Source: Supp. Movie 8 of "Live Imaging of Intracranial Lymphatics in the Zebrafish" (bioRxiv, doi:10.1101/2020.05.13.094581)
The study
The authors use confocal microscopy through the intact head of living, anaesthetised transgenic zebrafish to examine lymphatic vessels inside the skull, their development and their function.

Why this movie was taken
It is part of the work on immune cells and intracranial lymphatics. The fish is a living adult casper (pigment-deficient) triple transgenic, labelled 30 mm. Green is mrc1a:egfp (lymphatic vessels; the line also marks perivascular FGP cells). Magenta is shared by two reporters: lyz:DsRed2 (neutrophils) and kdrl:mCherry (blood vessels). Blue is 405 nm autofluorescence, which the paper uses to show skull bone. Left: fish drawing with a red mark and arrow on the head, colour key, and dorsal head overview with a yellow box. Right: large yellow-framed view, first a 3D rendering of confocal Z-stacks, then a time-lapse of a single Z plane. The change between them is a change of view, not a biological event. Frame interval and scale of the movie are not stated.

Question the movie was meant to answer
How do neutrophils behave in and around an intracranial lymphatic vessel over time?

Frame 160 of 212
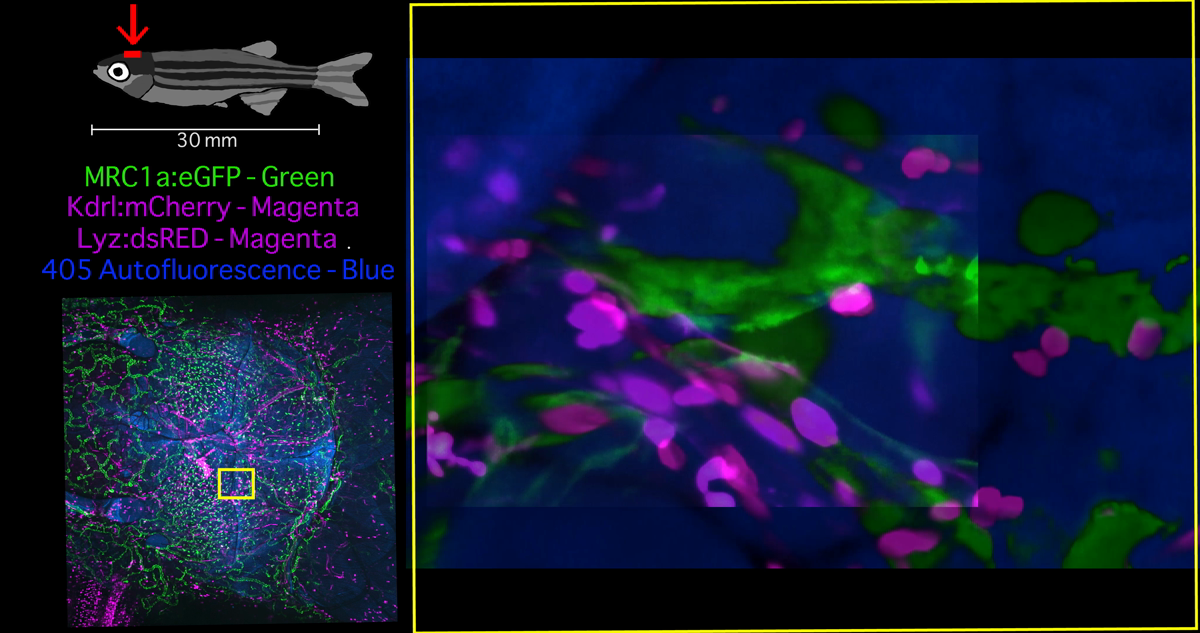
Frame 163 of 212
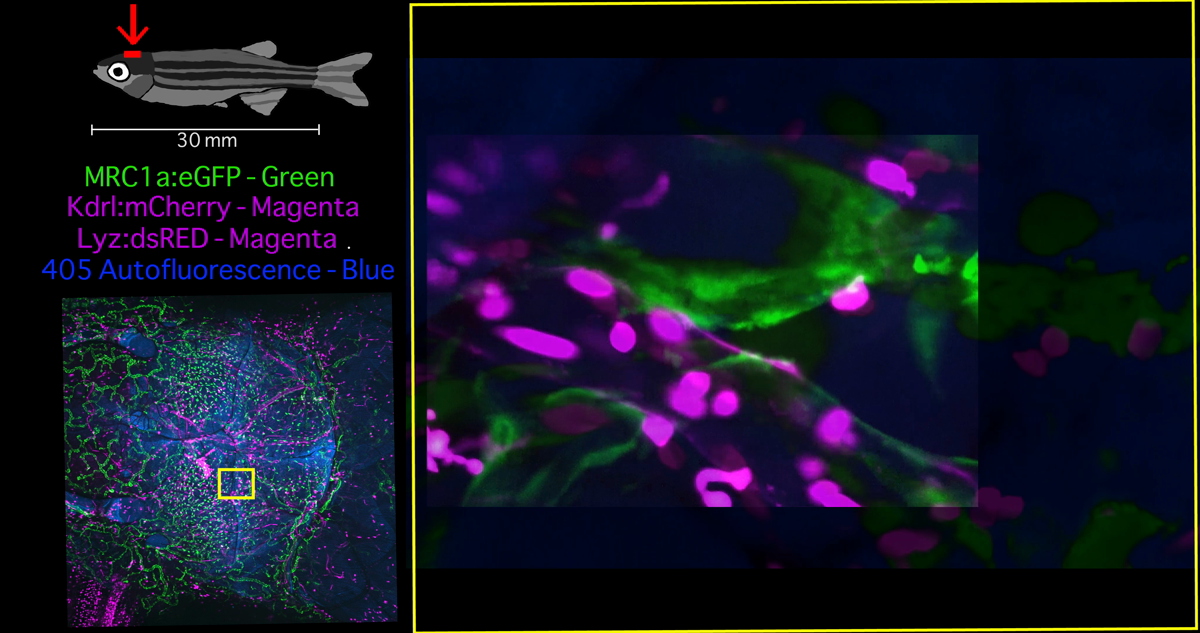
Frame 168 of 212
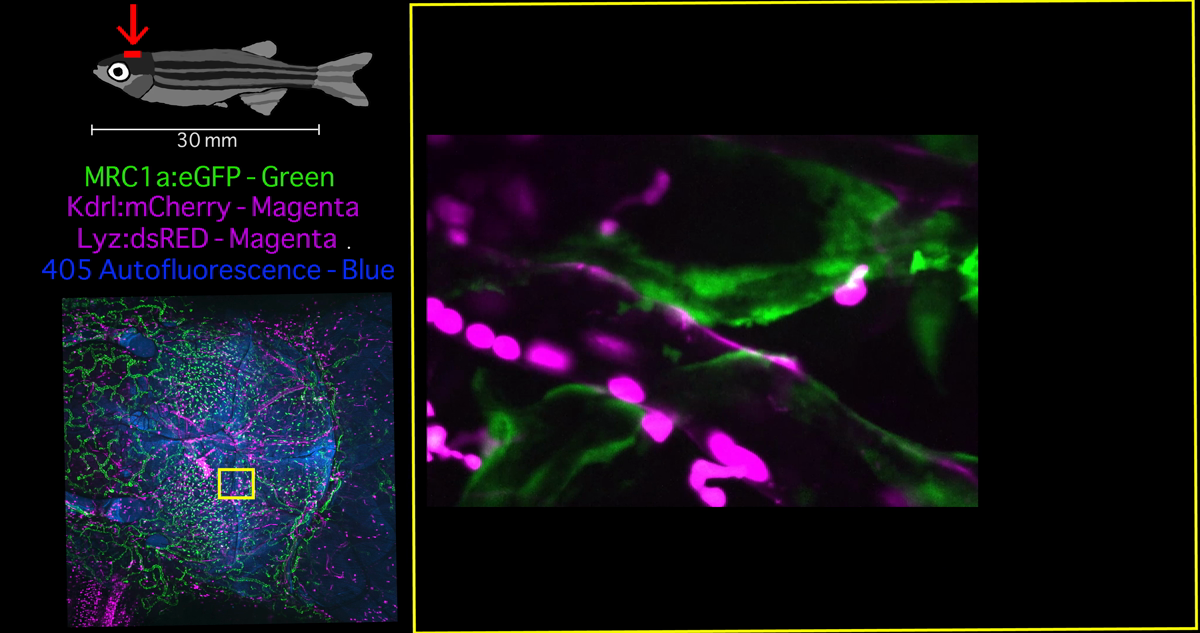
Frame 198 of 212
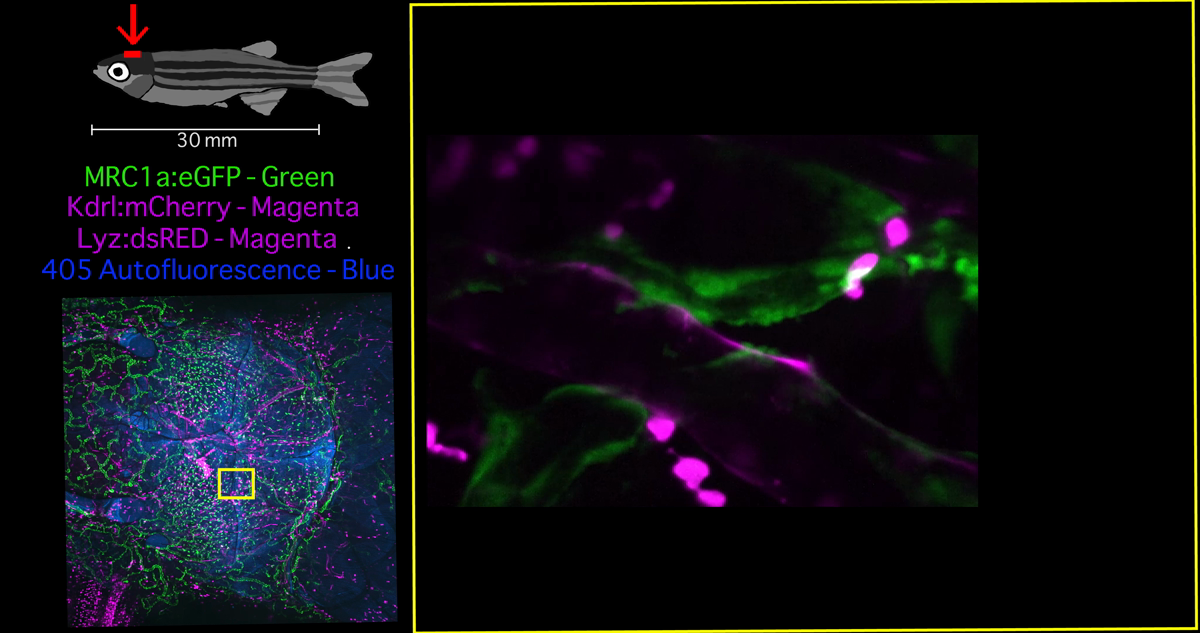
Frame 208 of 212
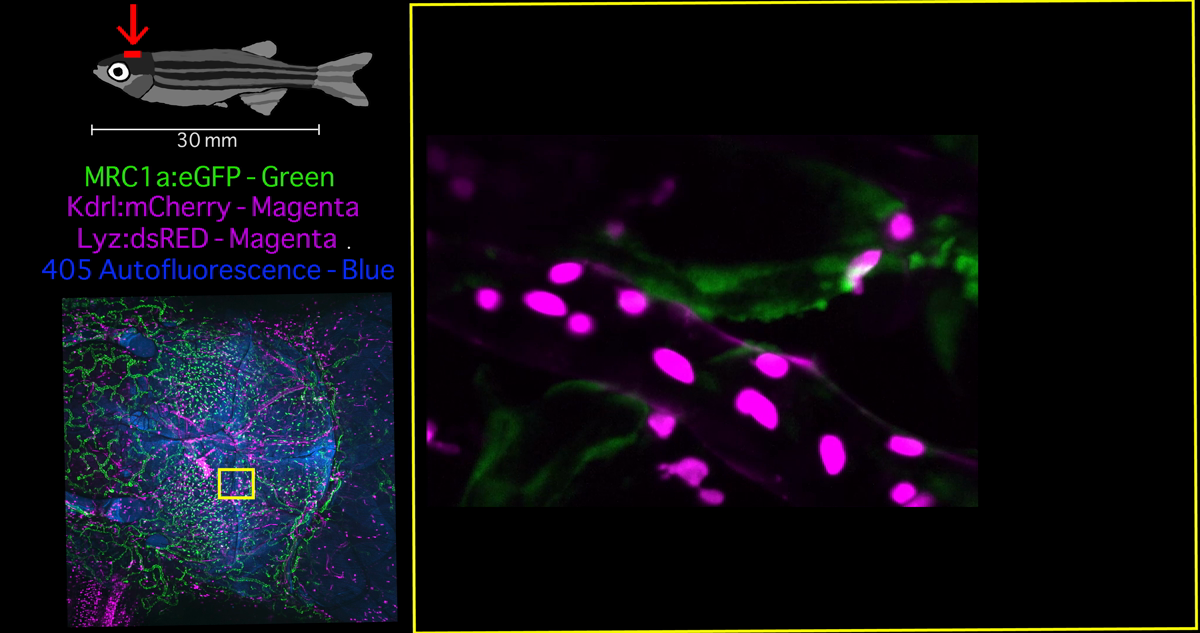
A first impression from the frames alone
A white overlap band sits between two mrc1a-poor ends of the crossing neutrophil, suggesting its tip has passed the wall. The frames show the cell change from a large outer lobe with a pale inner process (166-172) to an hourglass (178-190), then to a mostly inner body with a thin outer remnant (208). From about 178 the order along the cell is lyz-only outer lobe, white overlap at the waist, then a largely lyz-only inner tip. If the overlap marks endothelium, a tip beyond it suggests the cell has cleared at least one wall layer, rather than lying on the surface, where overlap should run along the whole inner part. This is stronger evidence for luminal entry than the shrinking outer lobe alone. The tip stops advancing late, so the cell may be held at the opposite wall or by its tail. One plane leaves depth unresolved, and the authors already highlight the crossing itself.

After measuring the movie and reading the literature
Neutrophil squeezes through a fixed green patch
In one filmed event, a neutrophil pushing into a lymphatic vessel over the brain of a living adult zebrafish slides through a bright green patch that stays put on the vessel edge, which supports a crossing of the wall, but its tip is not dark enough in green to prove that it reached the vessel's interior.

Luminal entry is not shown here. It would need z-views or a lumen tracer, and the reader's own test, a tip nearly free of EGFP, came out against it: tip green exceeds the flanking vessel in 7 of 7 measurable images and keeps roughly two thirds to nine tenths of it after bleed-through is removed. The vessel is hazy and partly en face in this plane, so out-of-focus wall may explain this; equally the tip may lie above, below or within the wall.

What is seen is one neutrophil in ten distinct images, about one minute apart by matching to Fig 7. It begins as a lobe outside a broad mrc1a:egfp lymphatic with a small pale process, becomes an hourglass, and ends mostly inside the vessel outline. The order outer magenta lobe, white band, inner magenta tip is real from frame 175 to 205. The band is an oblique hook covering half of the cell rather than a thin waist, and its core is clipped.

The best evidence for crossing is motion. Using three separate parts of the vessel as reference, the band shifts by -0.8 to -3.6 px from frame 170 to 210 while the cell moves 17-20 px through it (one reference misregistered in one image). The fraction of cell beyond a fixed line rises from 0.06 to 0.69. This rules against green cargo, which would travel with the cell. Bleed-through is present but low and even across the outer lobe and other stationary cells. Movie 7 neutrophils show no such band. A cell sliding past a fixed surface fold would also give a fixed band, so crossing is likely rather than proven.

Two readings were weakened by my own measurements. The tip slows, but cell area and vessel signal also fall, so focus drift or bleaching is as good a cause as tethering. Green beside the crossing point rises relative to the fading wall, which suggested an endothelial sleeve, but with a strict mask its absolute level does not rise.

The source paper already reports this cell as transmigrating into the vessel, and Fig 7F-I shows the band without comment. Fig 7J warns that neutrophils over green often look white. Neutrophil entry into lymphatics is known in mouse muscle, and cup-like lymphatic structures around dendritic cells. What remains new is small: a measured, vessel-fixed green band in one event, and the finding that the tip does not show luminal entry. Unsaturated fast z-stacks with a lumen tracer, over several crossings, would decide it.

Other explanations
(1) The cell moves over or under the vessel, pinched by a surface cell, fold or FGP. For: single plane; tip at least as green as the vessel. Against: hourglass held at the vessel edge and steady transfer of the cell body, though a vessel-fixed band is also expected under this rival. About 20%.
(2) Green cargo inside the neutrophil. Against: the band does not travel with the cell, and green stands outside the cell outline at 210. About 3%.
(3) DsRed bleed-through or display clipping makes the band. Against: bleed-through is low and even in the outer lobe and in isolated stationary cells (G about 48 falling to 20). Clipping does exaggerate the band. About 2%.
(4) The patch is a pre-existing endothelial cell body or fold at the crossing point: compatible with crossing and not excluded; a small green spot is already there in the first image.
Slowing: cell area falls 890 to 742 px and vessel haze 79 to 16, so focus drift or bleaching is as good as tethering or far-wall contact.

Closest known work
Nearest: the source preprint (opened), same cell and same claim of transmigration. Left as new: only the measurement that the green band is fixed to the vessel while the cell passes, and that the tip is not EGFP-free.
PMC5347029 (opened): mouse cremaster neutrophils cross lymphatic endothelium in 4.5 +/- 0.6 min, with z cross-sections. Same process; TNF-stimulated muscle, better depth proof.
PMC8393520 (opened): review of LYVE-1 transmigratory cups around dendritic cells entering lymphatics. Similar geometry; different leukocyte and marker; it states neutrophils assemble no hyaluronan coat.
PMC8437435 (opened): endothelial junction flaps where neutrophils leave blood vessels; opposite direction.
PMC11294460 (opened): dendritic cells cross lymphatic endothelium at multicellular junctions.
PMC12642638 (opened): same lab and lyz:dsred line after meningeal vessel injury; no lymphatic crossing in the passages read.
PMC6546724, PMC8393351 (opened): reviews.

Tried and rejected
Repeated frames, saturation, drift, bleed-through and fading were measured. A growing sleeve was downgraded when the strict mask removed its absolute rise. A band-to-haze ratio was dropped because the band is clipped. Tip green could not be measured before frame 180 (too few pixels). Chroma compression gives faint dark rings at cell edges, not a band. White overlap alone was rejected as proof of crossing: Fig 7J cells also look white over green. Searches found no zebrafish or neutrophil report of a lymphatic endothelial collar.

